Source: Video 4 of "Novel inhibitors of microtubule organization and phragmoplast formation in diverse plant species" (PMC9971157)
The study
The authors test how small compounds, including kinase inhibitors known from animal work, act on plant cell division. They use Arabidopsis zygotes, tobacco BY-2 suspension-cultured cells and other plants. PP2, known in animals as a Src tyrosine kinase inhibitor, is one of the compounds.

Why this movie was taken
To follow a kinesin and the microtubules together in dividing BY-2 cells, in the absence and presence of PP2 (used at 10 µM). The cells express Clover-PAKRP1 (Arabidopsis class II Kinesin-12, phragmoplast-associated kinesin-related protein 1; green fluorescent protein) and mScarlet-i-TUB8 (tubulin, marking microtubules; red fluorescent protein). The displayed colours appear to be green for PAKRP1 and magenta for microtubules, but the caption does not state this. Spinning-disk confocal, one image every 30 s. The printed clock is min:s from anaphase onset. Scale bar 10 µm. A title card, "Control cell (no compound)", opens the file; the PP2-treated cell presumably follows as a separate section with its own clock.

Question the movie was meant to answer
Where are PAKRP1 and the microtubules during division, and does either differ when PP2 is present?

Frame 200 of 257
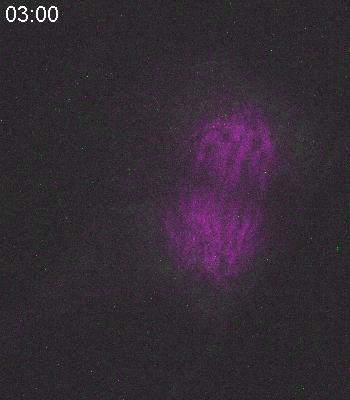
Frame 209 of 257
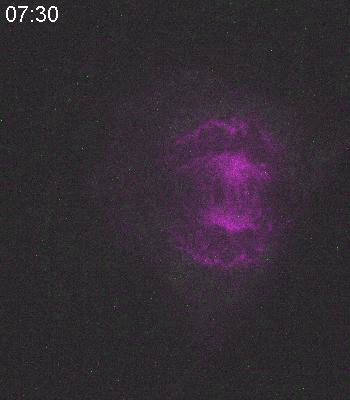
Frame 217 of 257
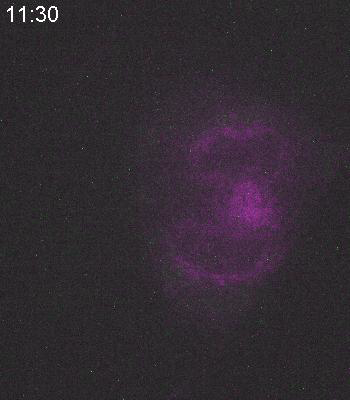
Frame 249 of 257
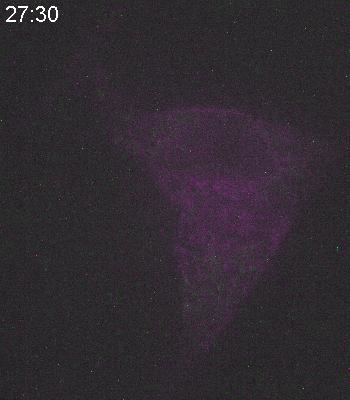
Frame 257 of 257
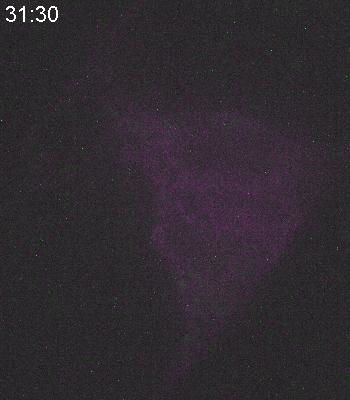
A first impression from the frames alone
PAKRP1 does not accumulate in presumed nuclei after PP2. Seen: control presumed nuclei are enriched in PAKRP1 from about 17:00. In the PP2 cell it stays cytoplasmic, rims the zones and becomes grainy, to 31:30. Inference: PP2 may affect a state of the kinesin needed both at the midzone and for import, such as its phosphorylation, or may delay nuclear re-formation. This second localisation defect is not part of the microtubule question and could not follow simply from a missing phragmoplast, because control import starts while midline PAKRP1 is still bright.

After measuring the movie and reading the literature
Kinesin re-enters nuclei less under PP2
After division, a plant cell-plate kinesin normally becomes concentrated in the two new nuclei, but in all three PP2-treated tobacco cells that could be measured (one per movie) its nuclear enrichment was about 60% of that in the paired untreated cell; why is untested.

PAKRP1 works at the phragmoplast midzone. In untreated BY-2 cells it also ends division concentrated in the daughter nuclei, visible in Fig 3B at 40:00 but not discussed in the text read. The first reader saw that this does not happen in the PP2 cell of Video 4.

The cause is untested: there is no import reporter, no 3D volume, no other cytokinesis-blocked cell, and one cell per condition per movie. The difference itself is measurable. Control nuclear/cytoplasmic PAKRP1 stays near 1 until about 25 min after anaphase onset, reaches 1.35 at 27-31 min and peaks at 1.5-1.6; the PP2 upper zone stays at 0.77-0.83 to 31.5 min, whatever background or crosstalk is assumed. The reader's 17:00 is too early, so Video 4 gives only about 4.5 min of informative overlap.

Videos 6 and 7 carry a histone marker and other PAKRP1 constructs, and both agree. PP2/control enrichment is 0.61, 0.57 and 0.63 in Videos 4, 6 and 7: three of three testable pairs. Two further movies cannot test it. Yet PP2 nuclei in Videos 6 and 7 still rise 1.5- to 1.8-fold, against 3.3- to 4.4-fold in controls, and early Video 7 values overlap. This is reduced or delayed accumulation, not exclusion.

The proposed mechanisms fare less well. Phosphorylation of the nine mutated serines is an unlikely requirement for entry, because PAKRP1(Ala) is strongly nuclear in Fig S8C and PAKRP1(Asp) behaves like the unmodified protein under PP2. Failed nuclear re-formation is unlikely in Videos 6 and 7, where PP2 nuclei decondense and show nucleoli, but is unmarked in Video 4. In those two pairs PP2 nuclei are larger, and concentration times area^1.5 is similar (138 vs 120; 121 vs 117), so dilution could account for them. It does not account for Video 4, whose PP2 zones are not larger; there a missing released phragmoplast pool, slower import or delay remain. Early overlap of import with the phragmoplast does not rule out an indirect effect, so the reader's 'could not follow simply from a missing phragmoplast' is not established.

I conclude that a second PAKRP1 localisation difference exists in these three PP2 cells, shown but neither described nor measured in the source. An indirect effect is slightly favoured; a separate PP2-sensitive import step is possible (0.2). The nearest later work discusses PP2, TIO and Kinesin-12 at the phragmoplast.

Decisive tests: 3D nuclear content for at least 60 min in many solvent- and PP2-treated cells with an NLS reporter, beside cells whose cytokinesis fails for another reason.

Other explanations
1. PP2 slows import or retention of PAKRP1 specifically (about 30%). For: 3 of 3 pairs; Video 4 zones do not fill although not enlarged; control rise overlaps the bright phragmoplast. Against: similar integrated amount in 2 of 3 pairs; no NLS reporter.
2. Loss of phosphorylation at the nine mutated serines blocks entry (about 5%). Against: PAKRP1(Ala) is bright in the 2 nuclei shown in Fig S8C; PAKRP1(Asp) is not rescued. Caveat: Ala cells are interphase overexpressers, and Asp may not mimic phosphate.
3. General delay of mitotic exit or envelope re-formation (about 15%). For: Video 4 PP2 has no envelope marker, and a slow rise in Videos 6/7 fits delay. Against: in Videos 6/7 PP2 chromatin decondenses with nucleolar holes by 35 min on the movie clock.
4. Focus, bleaching, crosstalk, scaling or cell-to-cell variation (about 5%; n = 1 per condition per movie). For: TUB8 exclusion is shallower in Video 4 PP2; 45-50% of green pixels are clipped to zero in Video 6 PP2; control in Videos 4-7 is not labelled as solvent-treated. Against: same direction in three pairs; cytoplasmic green steady; in controls chromatin red falls while green rises.

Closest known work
Nearest: PMC9971157 (source, opened): same cells; reports loss of midzone PAKRP1 under PP2. The nuclear difference is visible in Fig 3 but unstated. Left as new: its measurement, timing, and repeat in the histone-marked Videos 6 and 7.
PMC13323771 (opened at keyword passages): Kin-12A/B/F and TIO; says PP2 resembles tio loss and speculates PP2 may block TIO; the passages read give no post-mitotic nuclear Kin-12.
PMC6747500 (opened at keyword passages): Kinesin-12 review; PAKRP1 at phragmoplast plus ends; IMPORTIN-beta IMB4 binding by NACK1 and POK1 motors; no nuclear PAKRP1 in the passages returned.
PMC5827730 (abstract only): rice class-XIV kinesin enters BY-2 interphase nuclei; different kinesin and trigger.
PMC6588315 (abstract only): maize VKS1, a kinesin-14, in nucleus and on microtubules; no PP2.
Regulated nuclear import of animal midzone kinesins is a lead from memory; a check returned no direct paper. Eight searches are not exhaustive.

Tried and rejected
Measurements against the reading: control N/C near 1 until about 25 min; Video 7 early values overlap (control 1.50/1.15 at 28 min, PP2 1.14/1.36 at 27); PP2 nuclei in Videos 6/7 rise; integrated amounts similar; Video 4 control N/C falls after 41 min; PAKRP1L barely enriches even in control, so this cannot be extended to Kinesin-12 in general.
Against my own dilution idea: Video 4 PP2 zones not larger.
Rejected: onset at 17:00; red crosstalk (slopes 0.03-0.08); histone bleed-through. A first Video 6/7 mask that included phragmoplast, text and scale bar was replaced. Threshold 0.3 merged the two PP2 nuclei in Video 6 and was discarded. My first draft's 'roughly half or lower' was wrong: the ratio is 0.57-0.63.

